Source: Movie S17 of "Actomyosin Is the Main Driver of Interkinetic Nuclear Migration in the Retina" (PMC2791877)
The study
The authors film nuclei in the retinal neuroepithelium of living zebrafish embryos, whose progenitor nuclei change position between the apical and basal sides of the tissue during the cell cycle (interkinetic nuclear migration). They track nuclei and test what microtubules, their motors and actomyosin contribute.

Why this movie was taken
It is the blebbistatin condition, filmed for comparison with a control and with another inhibitor, BDM. Blebbistatin inhibits Myosin II; it was added at the start of the movie and removed after 30 min (100 µM in the methods; the caption prints 100 mM). H2B-RFP labels nuclei, shown in grey; two individual nuclei are pseudocolored red and yellow so they can be followed. Single panel, confocal time-lapse, beginning at 32 hpf, about 30 min between frames. The caption says 8 h; the printed clock runs from about 3 h 05 min to 12 h 05 min, and its zero point is not stated. No scale bar; the apical and basal sides are not labelled.

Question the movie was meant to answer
How do retinal nuclei behave over several hours after treatment with a Myosin II inhibitor?

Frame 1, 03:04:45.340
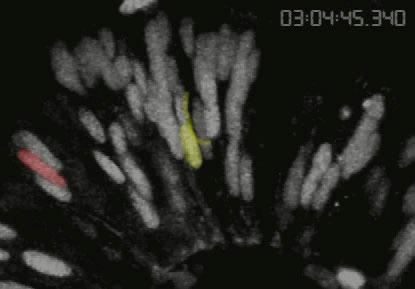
The retinal neuroepithelium is a pseudostratified sheet in which each progenitor spans from the apical surface to the basal lamina, with its nucleus at any depth in between. The progenitors here fan around a dark, rounded space that is probably the lens, and faint thin processes converge on it. That margin is therefore probably basal and the outer rim apical, although neither is labelled.

From other work, nuclei drift slowly and irregularly through much of the cycle, move rapidly to the apical surface in G2, divide there, and the daughter nuclei then move away basally. Candidate force sources are microtubule motors and actomyosin. Blebbistatin blocks Myosin II's force-producing cycle, so a pulse tests whether nuclear movement needs its contractility, and washout may show recovery.

At this starting point the tissue looks intact. H2B-RFP nuclei are spread across its depth, and most are slender and aligned with their cells' long axes, as expected of interphase nuclei squeezed into narrow cells. Both tracked nuclei lie away from the outer rim. The central one is a slender ellipse. The two thin strands of tint leaving it, one toward the rim and one sideways, run over the edges of neighbouring nuclei and are most likely stray outlining, not drawn-out chromatin. I see no clear mitotic figure at the rim. One frame cannot show movement or a drug effect.

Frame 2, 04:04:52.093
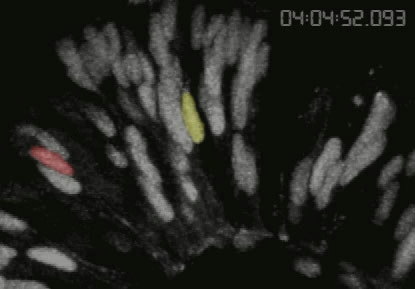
Over this hour the retinal nuclei largely hold their depth, with one modest exception. The whole tissue has shifted slightly, so only displacement relative to neighbours counts. By that measure the red-marked nucleus is essentially stationary, still sandwiched between the same two companions. The yellow-marked nucleus has moved toward the presumed apical rim by roughly a third to a half of its length, while the nuclei beside it barely changed. Its body keeps nearly the same length and its stray outlining is gone. It now occupies the place where a narrow nucleus lay just apical to it, so it has either slipped past that neighbour or the mark has passed to it; one step of an hour cannot exclude the second.

If drug was added at the first frame, the interval covers the 30 min pulse and about 30 min of washout. The small yellow shift could be residual motor activity, early recovery or passive crowding, and two time points cannot separate these. Some nuclei deeper in the tissue dim, shorten or newly appear, which could reflect focal drift. I still see no clear mitotic figure at the outer rim.

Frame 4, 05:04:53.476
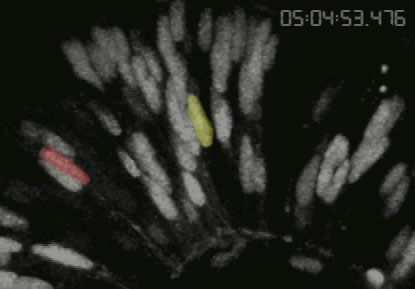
Nuclear movement remains slow about 1.5 h after the presumed washout. The yellow-marked nucleus has held its depth once the tissue's sideways drift is discounted, so its earlier apical shift did not develop into a sustained run to the rim. The red-marked nucleus edges basally: its deeper tip, which lay short of its lower companion's, now reaches slightly past it. That is only a fraction of a nuclear length and could reflect crowding, slow drift or a redrawn mask.

Next to the yellow nucleus, a nucleus once merged with the column above it now stands apart, perhaps after slipping slightly basally. Deeper nuclei also brighten or resolve into separate neighbours, probably through focal drift.

No clear mitotic figure appears at the outer rim. A compact, bright, round body near the presumed lens could be a condensed dying nucleus or a mitosis, but its identity is unclear. A larger bright oval lay nearby in the first frame and nothing comparable in the two frames between, so it may simply come and go with focus. The quiet fits lingering Myosin II inhibition, but also ordinary interphase, so these nuclei alone cannot distinguish them.

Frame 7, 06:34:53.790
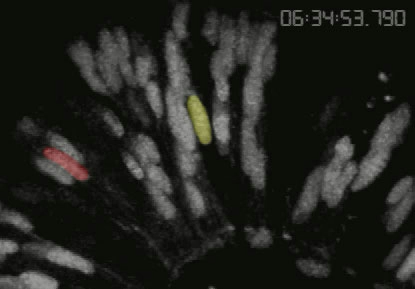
Retinal nuclei are still making only small, slow moves about 3 h after the presumed washout, with no sustained run to the presumed apical rim. The yellow-marked nucleus holds its depth. The red-marked nucleus hardly moves, while its companions slide slightly past it, the upper one basally and the lower one a little toward the rim. Such opposing shifts between neighbours argue against whole-tissue drift.

Right of the yellow nucleus, a gap between upper and deeper nuclei closes progressively into a continuous column. Upper nuclei probably slip basally, perhaps displaced by crowding, although focal drift could add to this. The bright group farther right resolves into overlapping nuclei, with no condensed chromosomes to suggest division.

The compact round body near the presumed lens disappears within 30 min without a visible daughter pair, so its identity stays open. Still no clear mitotic figure appears at the rim. Minor drift without apical runs is compatible with persisting Myosin II inhibition, but also with interphase.

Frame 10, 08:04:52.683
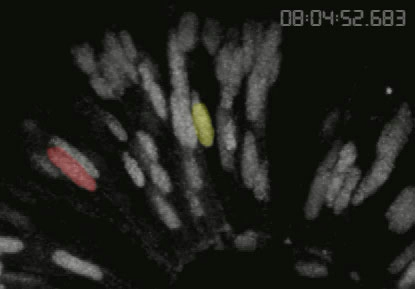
Retinal nuclei continue slow, partly opposed drift about 4.5 h after the presumed washout, still without a complete run to the presumed apical rim. The yellow-marked nucleus moves only with the tissue. The red-marked nucleus extends its basal end, mostly in the last half hour, while its upper companion slides basally and its lower companion recedes toward the rim and dims. Its mask also lengthens, so part of that gain may be outlining.

In the column beside yellow, overlapping nuclei creep basally, and the next column loosens into separate upper and deeper nuclei. Passive displacement by neighbours would fit such movement. An oval nucleus at the rim becomes rounder and shifts slightly basally, but its chromatin is not visibly condensed. On the far side of the red nucleus, a nucleus cut off by the edge of the imaged field draws its basal end rimward by about half its length within an hour, becomes compact and slightly brighter, then is gone from view. It could be an apical mover rounding for division or a nucleus leaving focus.

In other work, these progenitors cycle in about 6-7 h once rapid proliferation begins, but far more slowly before that (PMC3485567). Five hours without a clear mitosis among so few nuclei is therefore compatible with lasting inhibition, but also with interphase or divisions missed between frames or outside the focal plane.

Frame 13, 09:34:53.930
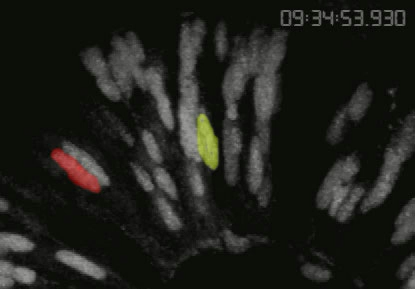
Retinal nuclei now show the first candidate for sustained apical movement, about 6 h after the presumed washout. In the group far to the right, one nucleus separates from the cluster and moves toward the presumed rim by roughly its own length or more within an hour, while a fainter neighbour stays behind. If these are the same nucleus throughout, this is directed transport, possibly returning Myosin II activity; nuclei entering the focal plane could mimic it.

The yellow-marked nucleus instead moves basally in steps. Its deeper end advances about a third of a nuclear length beyond tissue drift and its rear follows less, so it appears to stretch, although the mask also changes. The large nucleus beside it slips the same way, which fits shared crowding. The red-marked nucleus barely moves as its upper companion slides basally.

The rim nucleus that had rounded becomes elongated again without dividing, so it was probably not entering mitosis. No clear mitotic figure appears.

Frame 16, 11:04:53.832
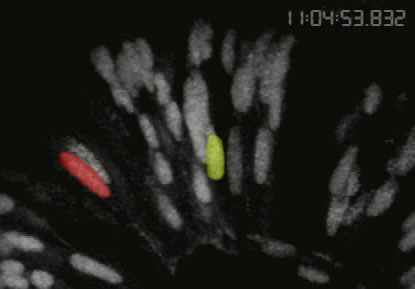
Retinal nuclei show their most complete apical migration so far, about 7.5 h after the presumed washout, in an unmarked cell. The far-right runner gains roughly another quarter of its length by 10:05, which makes more than one nuclear length of sustained apical movement in 1.5 h, and no labelled nucleus lies beyond it. There it rounds up and stays rounded at 10:35, as a nucleus would before dividing at the apical surface, where retinal mitoses occur in other work (PMC1854893). At 11:05 it is slimmer and about a fifth brighter while rim nuclei hardly change. That could be chromatin condensing into a plate seen edge-on, although a focal shift could mimic it. Directed transport is now the simplest reading, possibly returning Myosin II activity, or a cell the drug affected little.

Elsewhere movement stays slow and opposed. An unmarked, mid-depth nucleus between the two tracked ones creeps toward the rim by roughly half its length over 90 min, with a deeper neighbour following less far. Nuclei above them keep place or slip basally, so they may be exchanging space, though weak motor activity could also contribute.

The yellow-marked nucleus shortens mainly because its outlined rear moves basally, but a sliver of signal left outside the mask makes this uncertain. The red-marked nucleus edges only slightly basally past its companion. The central column separates into a rim nucleus and a deeper one.

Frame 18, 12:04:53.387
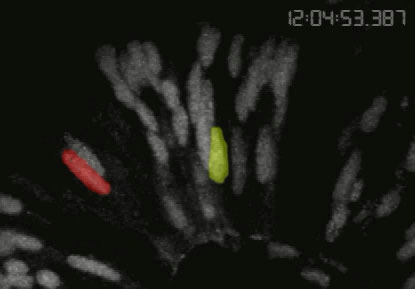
One retinal nucleus now appears to complete an apical run with a possible division, about 8.5 h after the presumed washout, while the rest still drift slowly. The far-right runner, rounded and then slim and bright at the presumed rim, becomes two-lobed at 11:35. At 12:05 a single elongated nucleus lies about a third of its length deeper. Run, rounding, brighter slim chromatin, two lobes and basal retreat follow the order expected of a normal division cycle. The two lobes could be daughter nuclei, one of which then leaves focus, but overlapping nuclei could give the same outline, and no separated daughter pair is resolved.

Two mid-depth nuclei between the tracked ones move apically together, more in the last half hour, by about half a nuclear length. The adjacent column slips basally and the deeper nucleus stays put. This could be returning motor activity, but the coupling also fits neighbours exchanging space.

The yellow-marked nucleus holds its depth; its mask now includes the apical sliver previously left outside, so its recent shortening was probably outlining. The red-marked nucleus is essentially stationary. The large body beside yellow resolves into two overlapping nuclei.

Neither tracked nucleus has run to the rim. Their quiet fits impaired Myosin II-dependent migration, but the unmarked runner suggests that at least one cell could still, or could again, migrate apically by the end. Long interphase in the tracked cells remains possible.

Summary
Retinal progenitors span the neuroepithelium from apical rim to basal margin, and their nuclei occupy different depths. In other work, nuclei wander for most of the cycle, run directionally to the apical surface in G2 and drift back partly by passive displacement (PMC4309187); actomyosin and microtubule motors are candidate force sources. Blebbistatin was presumably present from clock 03:05 to 03:35.

By 04:05 the central tracked nucleus had moved a third to a half of its length toward the presumed apical rim, then roughly held its depth until 08:05. By 09:35 it had slipped basally, and after that it changed little beyond tissue drift and mask changes. The peripheral tracked nucleus made only small, mainly basal shifts. Untracked neighbours slid slowly, often in opposite directions, and two mid-depth nuclei advanced together by about one nuclear length from 09:35 to 12:05. One far-right nucleus behaved differently: it moved apically by more than its own length from 08:35 to 10:05, rounded at the presumed rim, became slim and brighter at 11:05 and two-lobed at 11:35, then moved basally. This is a candidate division, although no separated daughters are resolved.

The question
After Myosin II inhibition, most retinal nuclei move slowly and over short distances, and neither tracked nucleus makes a sustained apical run. Frames 05:05 and 08:05 show the central nucleus nearly holding depth; 09:35 and 12:05 show its modest basal displacement and the peripheral nucleus staying beside its companion. In the companion control, which carries the same clock readings, one tracked nucleus runs about two nuclear lengths apically in an hour, rounds at 05:05 and has a likely daughter beside it at 05:35; the other shortens and rounds near the rim around 08:35. Against that, the treated tracked nuclei are strikingly quiet.

The movie answers partly. It supports reduced migration for hours after a short pulse, but not a complete or permanent block, because the late far-right run breaks the pattern. That run may show recovery after washout, or a cell that was little affected; the movie cannot tell which. Only two nuclei are marked, cycle stage is unknown, 30 min intervals could miss a brief run or division, and the clock's zero relative to drug addition is not stated.

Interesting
1. A late apical run with rounding, brighter slim chromatin and a two-lobed outline (08:35-12:05) may be the first migration and division to recover. I am fairly sure of the run and rounding, less sure of the division. Faster z-stacks with a membrane marker and a Myosin II activity reporter, with and without washout, would test recovery and show whether the two lobes separate.

2. Neighbouring nuclei slide in opposite directions, especially between 05:05 and 12:05. Crowding may displace nuclei passively even with Myosin II impaired. I am moderately sure of the movement, less sure of the cause. Faster 3D tracking, and laser removal of one neighbour, would test whether its partner moves in response.

3. Few possible mitoses appear in 9 h, although retinal progenitors in rapid proliferation cycle in about 6-7 h (PMC3485567). Blebbistatin may delay the cycle or keep nuclei from the apical surface, but few nuclei are sampled and divisions could be missed. Confidence is low. A PCNA or FUCCI reporter with phospho-histone H3 staining, against vehicle controls, would separate these. The compact bright body beside the presumed lens at 05:05 is probably not informative, because similar bodies lie near the lens in the control.

